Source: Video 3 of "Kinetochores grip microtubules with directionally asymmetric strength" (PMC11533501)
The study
The authors assemble single kinetochores from budding yeast (Saccharomyces cerevisiae) whole-cell lysate onto short centromeric DNAs tethered to a passivated coverslip by a biotin-avidin link. They let these capture microtubules and study the attachments by TIRF microscopy. There are no living cells in the movie.

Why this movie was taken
It is part of experiments that locate tagged kinetochore proteins relative to the DNA tether point. The kinetochore carries GFP-tagged Ndc80, a microtubule-binding component (cyan). It is bound to the tip of a taxol-stabilised microtubule labelled with a far-red dye (magenta). A syringe pump drives buffer gently through the chamber (0.6 ml/min), and the flow direction is switched back and forth. Left panel: merged view, scale bar 4 µm. Right panel: greyscale zoom on the Ndc80-GFP spot, scale bar 1 µm; the vertical yellow line marks the approximate position of the DNA tether point. Frames were collected every 200 ms; no clock is printed.

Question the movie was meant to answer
How do the microtubule and the Ndc80-GFP spot behave relative to the tether point when the direction of flow is changed?

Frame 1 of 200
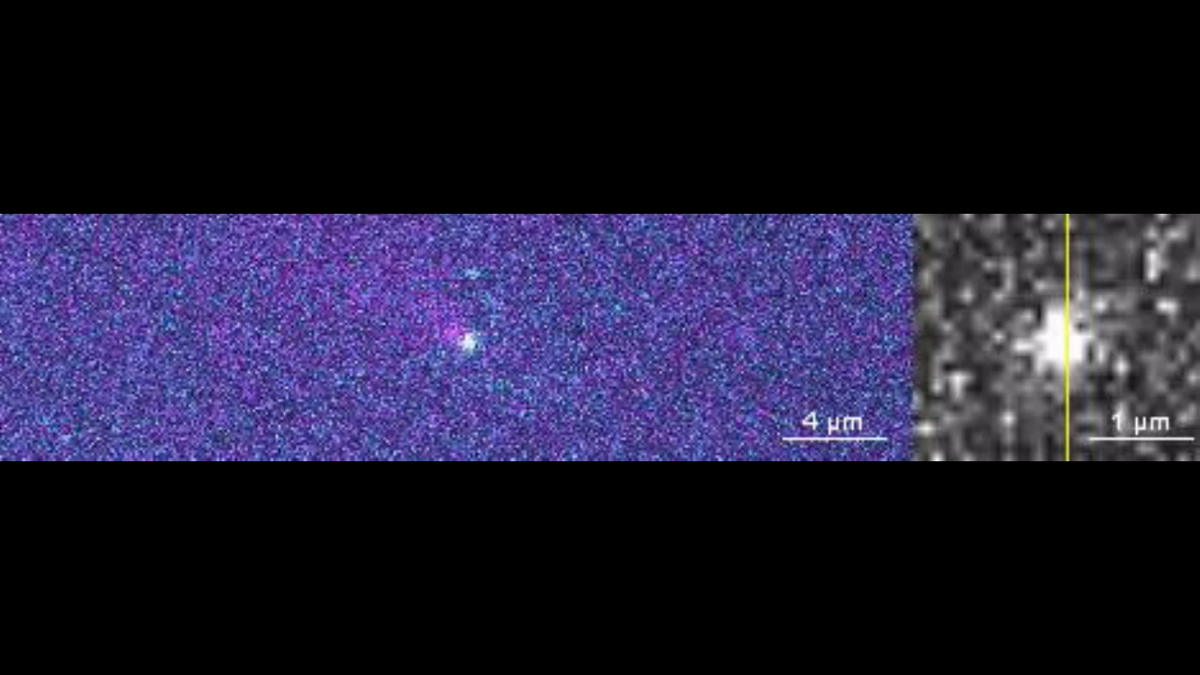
A single budding yeast kinetochore, assembled from lysate, links two things here: a short centromeric DNA fixed to the coverslip and the tip of a microtubule. In yeast cells, inner kinetochore proteins sit on the centromeric nucleosome, and several copies of the rod-shaped Ndc80 complex reach outward from them to grip one microtubule, with help from the Dam1 complex. That chain carries the pull that separates chromosomes. Here taxol prevents the microtubule from shortening, so the load comes from buffer drag along the filament instead. Reversing the flow should swing the microtubule around its anchor and pull the kinetochore the other way. How far Ndc80-GFP moves would show how far it lies from the DNA along the load-bearing chain, including any slack in the tether.

At the start, Ndc80-GFP forms one compact spot at the anchor, its bulk slightly to the side of the tether line where the microtubule lies. The microtubule shows only as a faint haze leading away from the spot, so most of it is probably tilted or fluctuating above the thin TIRF layer. This fits an end-on attachment with the filament trailing to one side, but one noisy frame cannot establish the flow direction or a true Ndc80 offset.

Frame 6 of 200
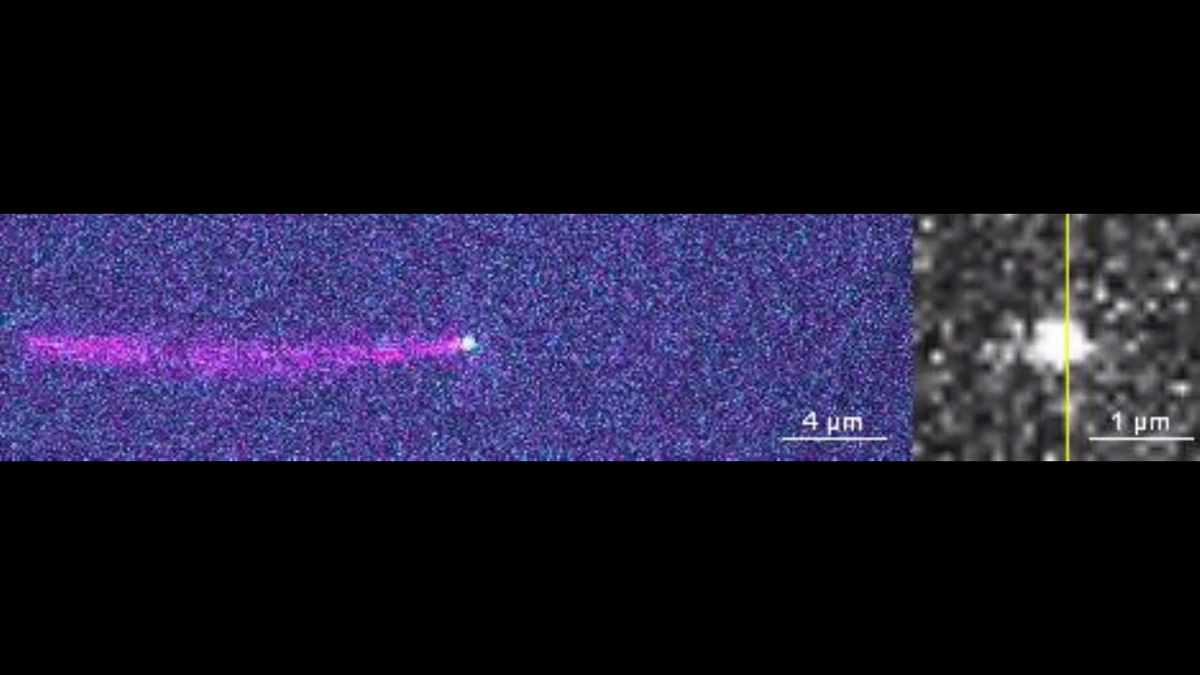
Buffer drag is now pressing the captured microtubule down along the coverslip, and its kinetochore holds it by one end. Within about a second the filament becomes visible from the Ndc80-GFP spot outward, first as a short stub, then as a blurred streak whose far part still wavers, and finally as a line about 17 µm long. This cannot be growth: polymerisation is far too slow, and the attached end does not move. The existing filament is instead settling into the thin TIRF layer, with its free end last because it swings most widely. This supports the earlier reading of a tilted, fluctuating microtubule.

No filament extends past the spot on the opposite side, so the attachment is at the tip. The free end points downstream, so the kinetochore is probably under light tension. Ndc80-GFP stays put, its bulk still slightly to the microtubule side of the tether line; its changes in shape are noise. Only a flow reversal can test whether that offset is real.

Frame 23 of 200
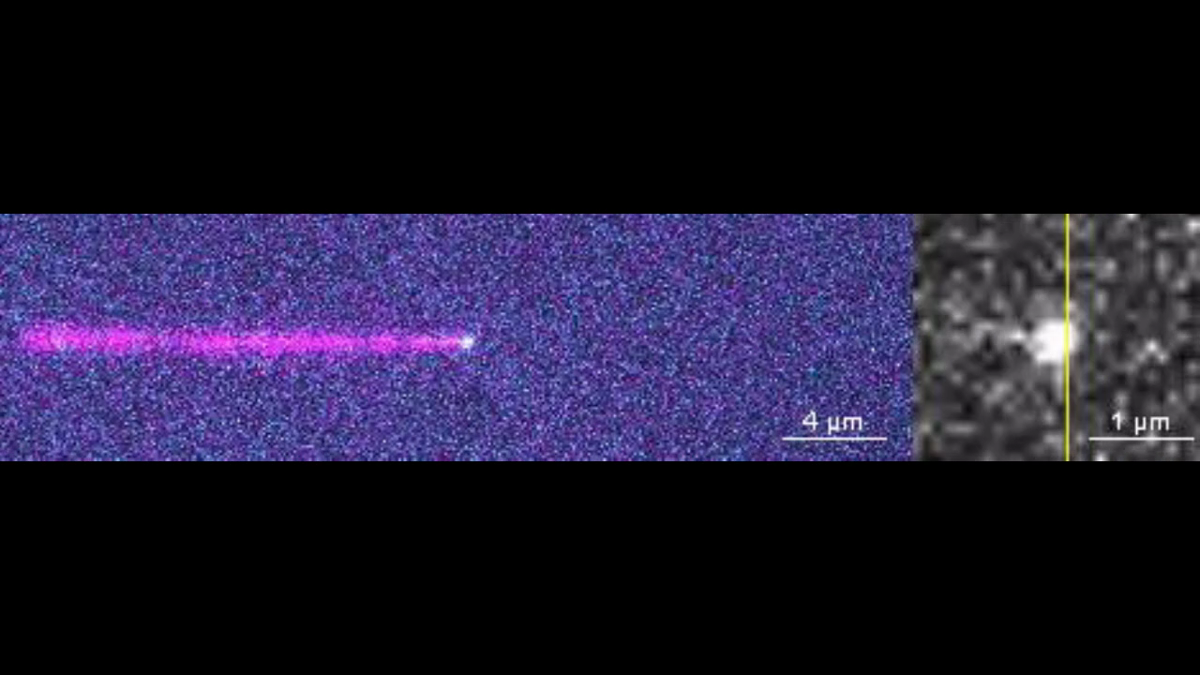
The kinetochore keeps its end-on grip while steady flow holds the microtubule nearly straight. Over these 3.4 s the filament's gentle bow flattens. Its far part briefly blurs and dims, probably as it lifts out of the TIRF layer, then settles again within about half a second. The attached end barely wavers. Drag adds up along the filament, so tension is lowest at the free end, where thermal motion can still bend it, and highest at the kinetochore, which bears the whole load. The length stays near 17 µm, as expected with taxol.

Ndc80-GFP neither slides along the microtubule nor lets go. Its centre averages about 0.1 µm downstream of the tether line, up from about 0.06 µm while the filament was still settling. Single frames scatter by only about 0.025 µm, so the offset is real in the image and fits a kinetochore and DNA tether drawn out toward the filament as tension builds. An error in the line's approximate placement could still account for part of it, and flow has not yet reversed.

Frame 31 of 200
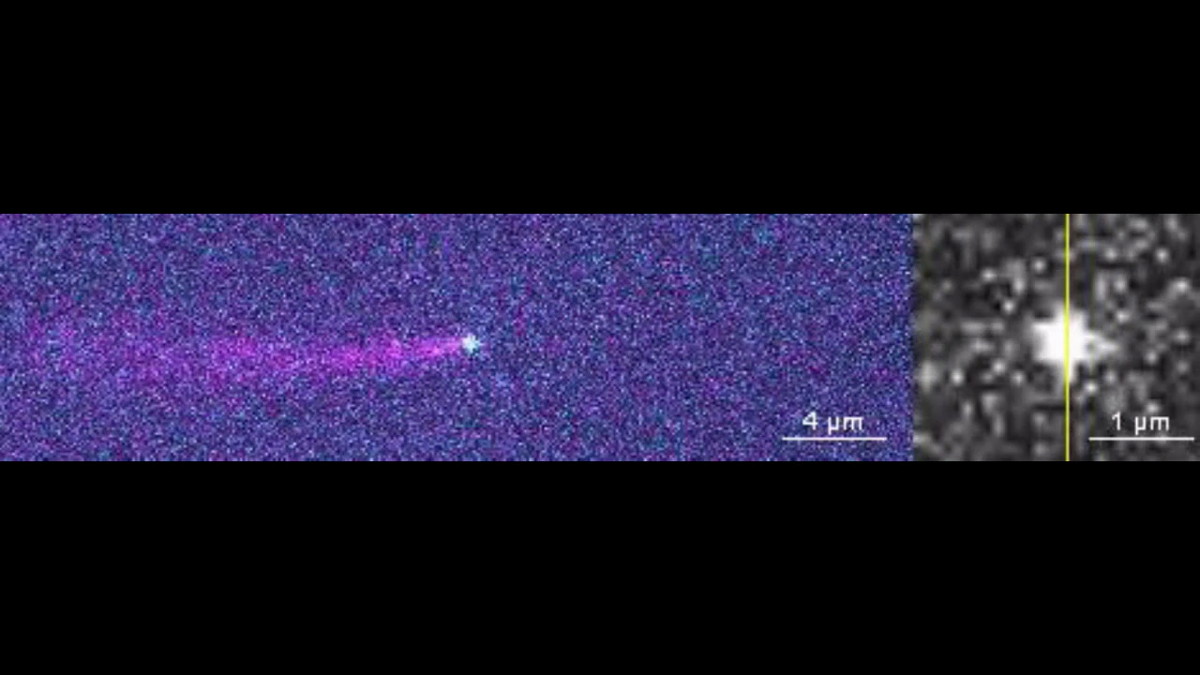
The microtubule is losing its taut, flattened posture while the kinetochore keeps hold of its tip. For about the first second the filament stays nearly straight. Over the last 0.6 s it blurs, bows sideways and fades, most strongly toward the free end, while the part next to Ndc80-GFP stays visible. This is not depolymerisation, since taxol stabilises the lattice and the whole distal half dims at once. More likely drag is weakening as the pump prepares to reverse, and the slackened filament is fluctuating up out of the TIRF layer. The earlier dimming recovered within half a second, so a brief excursion is still possible.

Ndc80-GFP also returns to the tether line, its offset falling from roughly 0.1 µm while the filament is taut to about 0.07 µm at 1.4 s and almost nothing in the final frame. That change is about four times the frame-to-frame scatter, although the full return rests on one frame. It fits a linkage relaxing as tension drops, and weakens the idea that the offset was only misplacement of the line. Ndc80-GFP has not crossed to the other side.

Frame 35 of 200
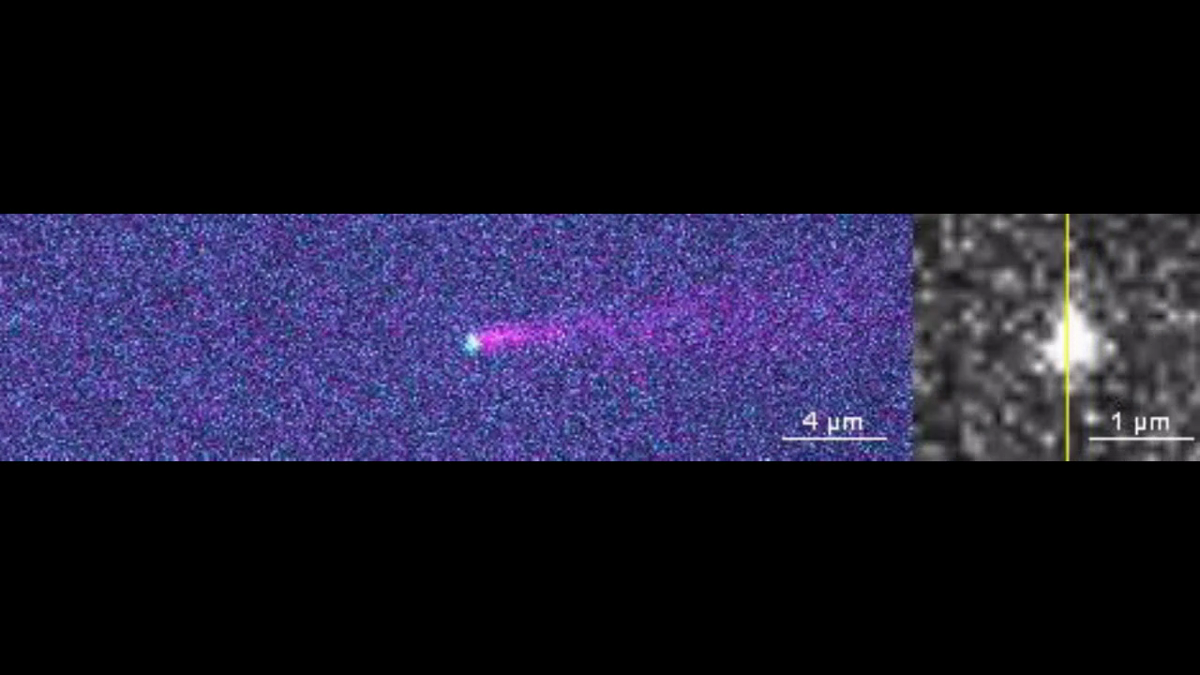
The kinetochore has come through a flow reversal without losing its microtubule: the filament pivots about its anchored tip and now trails in the opposite direction. Over about 0.6 s the visible part shortens toward Ndc80-GFP until almost nothing remains beside the spot; within one further 0.2 s frame, a sharp stub of 3–4 µm appears on the other side, with a faint haze beyond. The microtubule most likely swung up out of the TIRF layer and over the anchor, its attached end settling first. Depolymerisation and capture of a new filament could hardly fit this timing. This rules out the brief excursion considered earlier and supports drag having fallen before reversal. The swing requires a flexible joint somewhere between DNA and microtubule.

Ndc80-GFP stays at the anchor. While the filament is slack it sits only 0.02–0.04 µm to the old downstream side, far less than the 0.1 µm seen under tension; in the first frame after the flip it lies about 0.05 µm to the new downstream side. Ndc80 thus seems to follow the pull, stepping across in the same 0.2 s as the filament. The step is larger than the usual scatter, but it is a single frame.

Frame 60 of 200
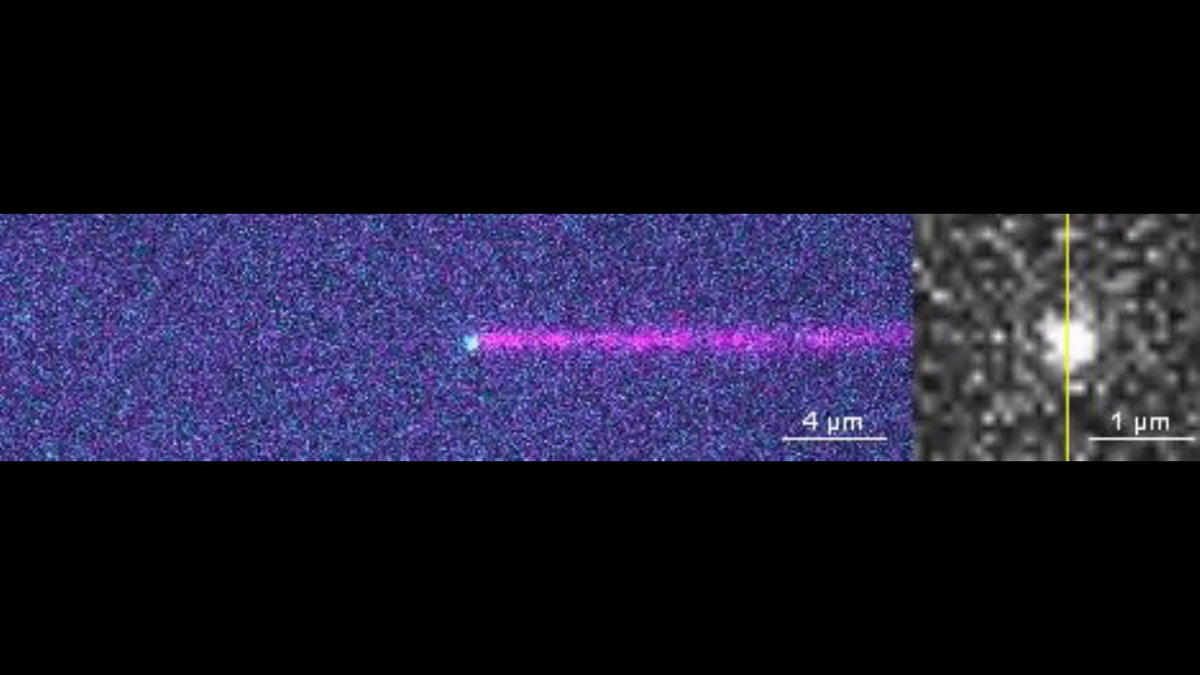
The kinetochore now bears drag in the new direction, still holding the microtubule by the same end. Within 0.2 s of the previous frame the filament can be traced from Ndc80-GFP to the field edge, about 17 µm away. Its distal part stays faint or diffuse for several seconds, then sharpens into a nearly straight line, so tension again appears to settle it from the anchored end outward. Dim gaps, the clearest about 4 µm from the kinetochore, lie at the same distances as when the filament pointed the other way. They are therefore features of the lattice, probably uneven tubulin labelling. Their constancy identifies one filament held by one end, without detectable sliding through the grip.

Ndc80-GFP averages 0.02–0.03 µm past the tether line on the new downstream side, although single frames can be centred or slightly upstream. The small offset suggests that the approximate line is slightly misplaced, so the shift between flow directions is the better guide. At about 0.12 µm it far exceeds the scatter of about 0.02 µm, and supports an Ndc80 that swings from one side of its anchor to the other under load. That displacement would include both the Ndc80 linkage and DNA tether slack.

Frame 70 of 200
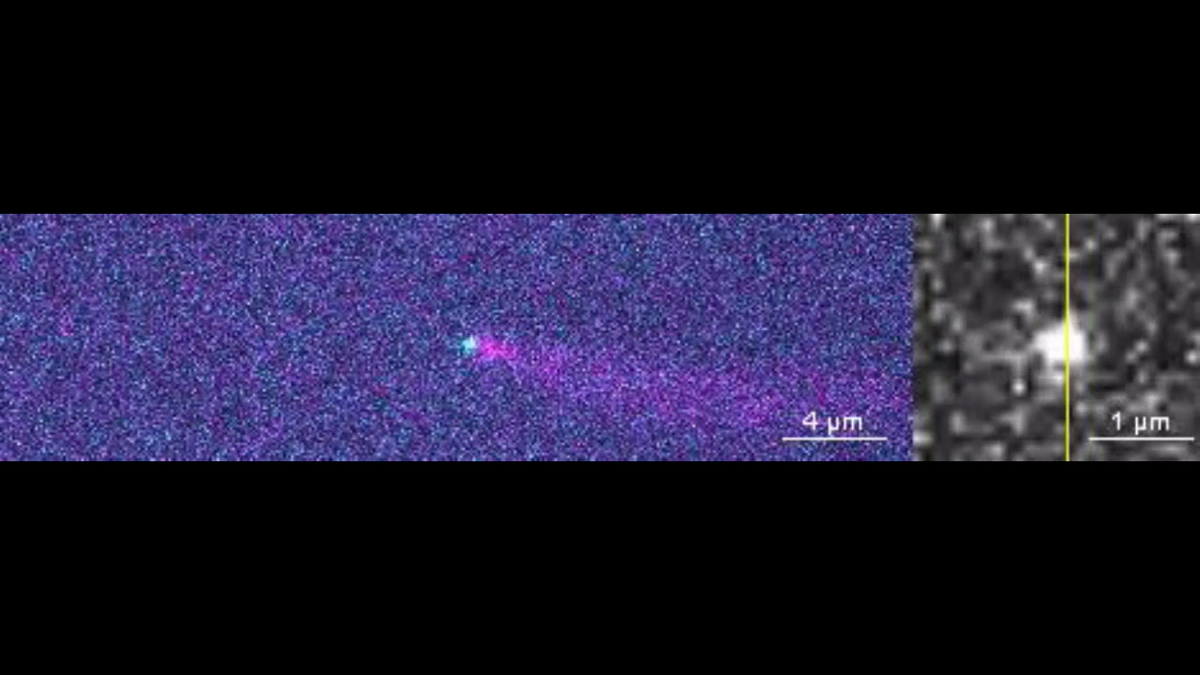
The kinetochore is losing its pull again but keeps its grip, as drag on the microtubule apparently falls ahead of a second reversal. The filament stays nearly straight for about 0.6 s, then bows sideways. By 1.4 s only a 1–2 µm stub next to Ndc80-GFP is distinct, and by 2 s the rest has returned as a broad haze slanting to the other side of its former line. A taxol-stabilised lattice would not vanish and return this fast, so the slack filament is probably swinging through and above the TIRF layer. It still points the old way, so flow has not clearly reversed.

The stub's tilt changes with the swing while Ndc80-GFP remains at its tip, which supports a flexible joint near the anchor. As the filament goes slack, Ndc80-GFP moves from about 0.03 µm downstream of the tether line to about 0.04 µm upstream and stays there for several frames. That is close to the midpoint of its two loaded positions, as expected if the linkage relaxes over its anchor once the pull is gone. The line itself probably sits slightly off the true tether point.

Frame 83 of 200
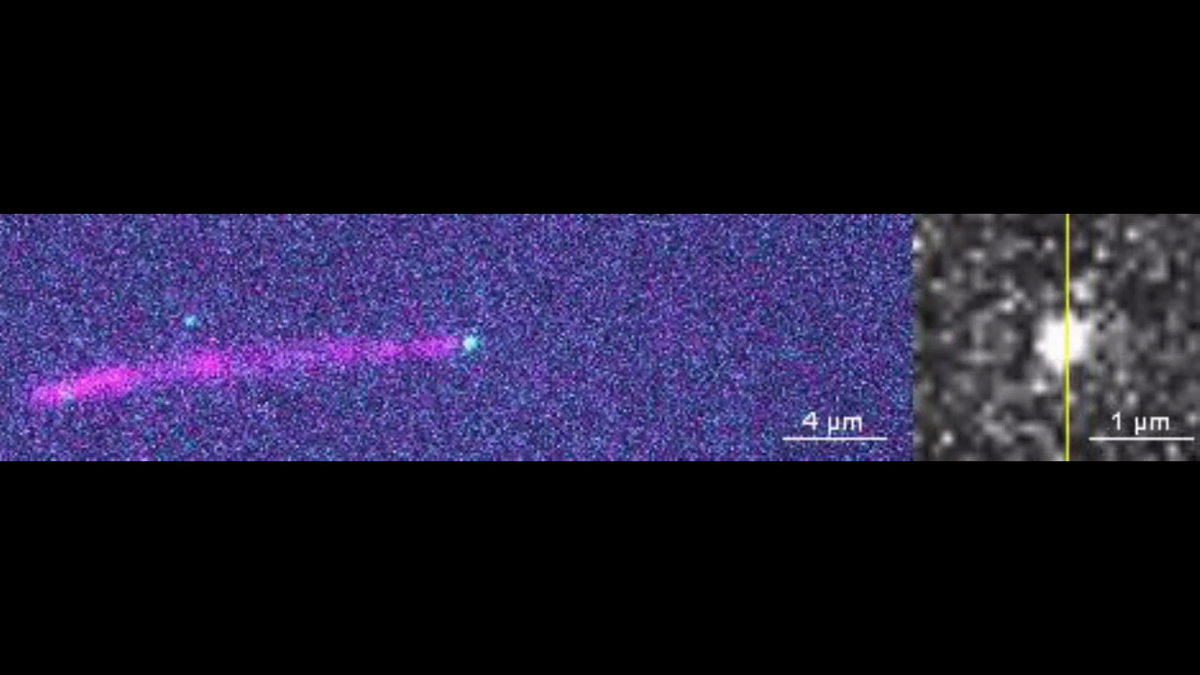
The kinetochore carries its microtubule through a second reversal without letting go. During the first 0.8 s the filament still slants toward the old side and fades to a short stub. At 1.2 s the stub points at right angles to the flow, by 1.4 s it is a diffuse fan slanting to the opposite side, and by 2.6 s it is a gently bowed line about 17 µm long. Unlike the previous swing, which mostly disappeared, this one passes around the side of the anchor near the glass, so the path varies while the pivot stays at Ndc80-GFP. The segment beside the kinetochore sharpens before the free end, again consistent with drag pulling the filament taut from its anchor outward. Recovering the original length and direction supports one filament held by the same tip.

Ndc80-GFP lies about 0–0.1 µm to the newly downstream side. This is the direction expected if the linkage follows the load, but the spot averages close to where it sat when the filament went slack, so a loaded shift has not clearly developed yet.

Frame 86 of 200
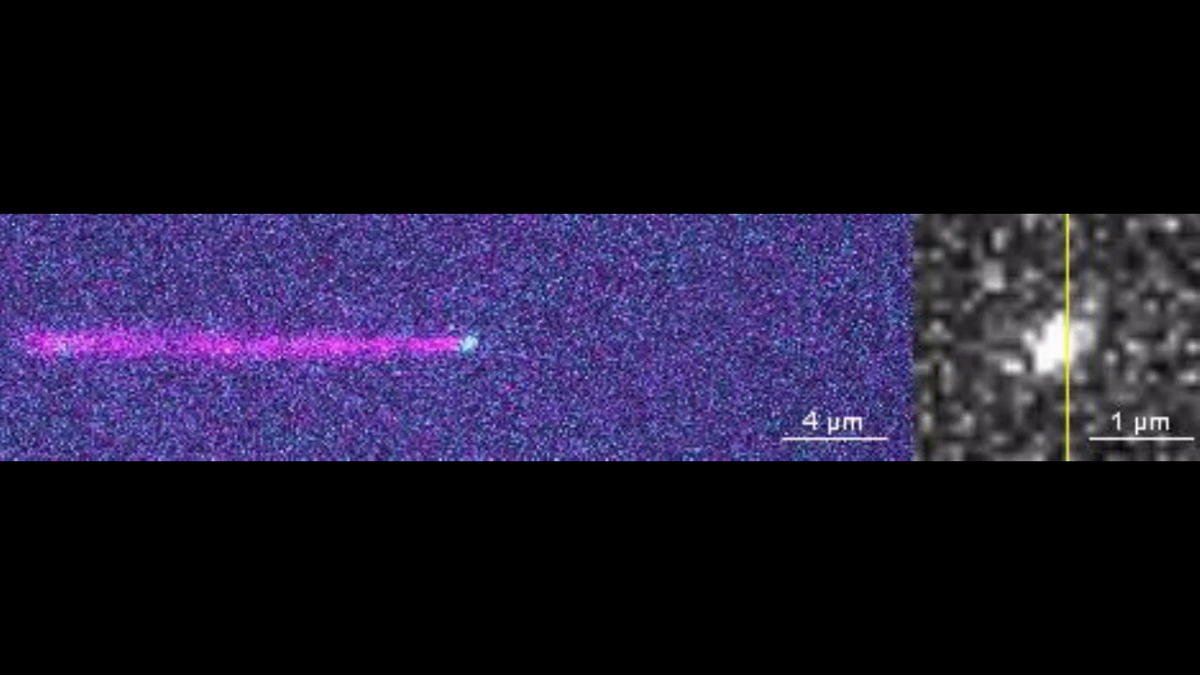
The kinetochore is back under drag in the original direction, and its microtubule now lies straight along the flow from the anchored tip. In 0.6 s the free end sweeps about 2 µm sideways into line with Ndc80-GFP, while the length stays near 17 µm. The distal half aligns first. The last few micrometres beside the kinetochore keep a slight slant until the final frame, so the remaining bend seems to be squeezed toward the anchor and then pulled out. Earlier notes had the filament settling into the TIRF layer from the anchor outward; its sideways alignment here finishes nearest the kinetochore instead. That fits a compliant joint at the pivot, although thermal bending could contribute.

Ndc80-GFP stays at the filament tip. Its offset downstream of the tether line grows from about 0.02 µm while the filament is still bowed to 0.07–0.09 µm over the next three frames. This approaches its offset before the first reversal, so a reversible, load-directed shift of the linkage gains support, though a longer average is needed.

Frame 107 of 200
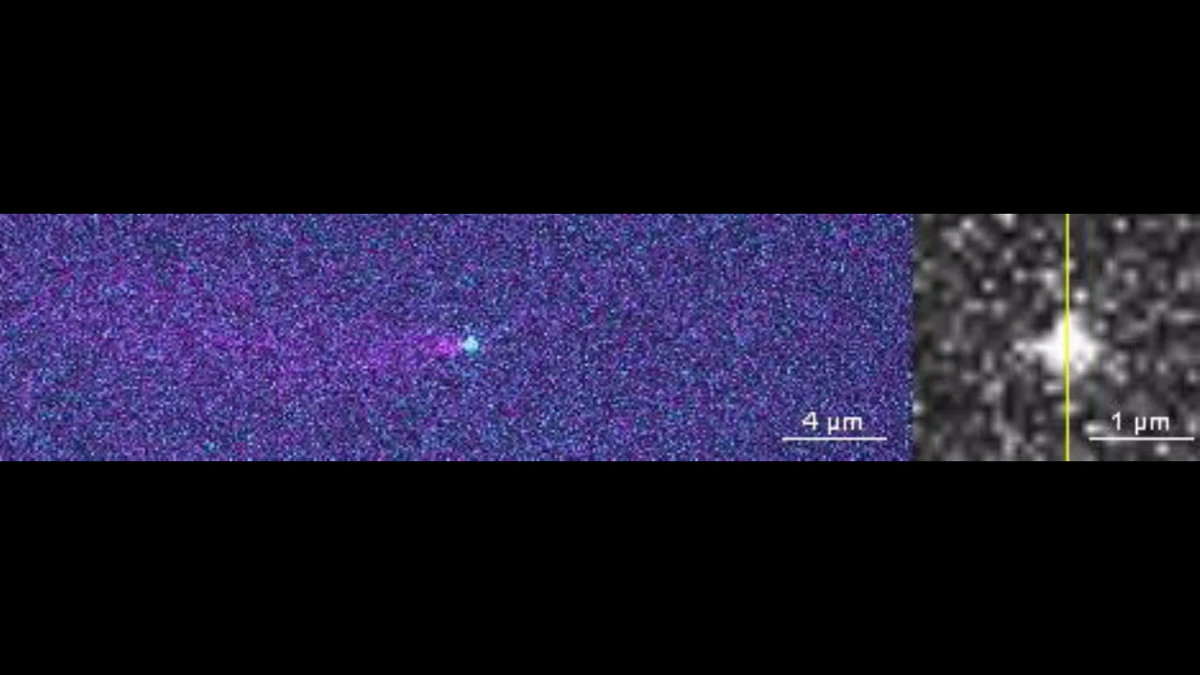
The kinetochore holds its microtubule under steady drag for about 3 s, then loses the pull as the filament goes slack, without letting go. The filament stays about 17 µm long and nearly straight, bows gently by 3.4 s, and within a further 0.8 s fades to a 1-2 µm stub beside Ndc80-GFP with a broad haze beyond. As before the earlier reversals, the flow has probably weakened and the filament is fluctuating out of the TIRF layer. The haze still lies on the old downstream side, so no reversal is visible yet. Two further GFP particles ride on the lattice, about 7 and 16 µm from the anchor; they are probably Ndc80-bearing material from the lysate. They keep their distance while the filament is taut, so the lattice is not sliding through the kinetochore's grip.

Ndc80-GFP averages about 0.08 µm downstream of the tether line while the microtubule is taut, then about 0.02 µm over the last four frames as it slackens. The repeated pairing of offset with tension strengthens the case for a linkage that extends under load and relaxes. The spot dims by half around 3 s and brightens again in the last frames, so Ndc80 has not left; blinking is likely.

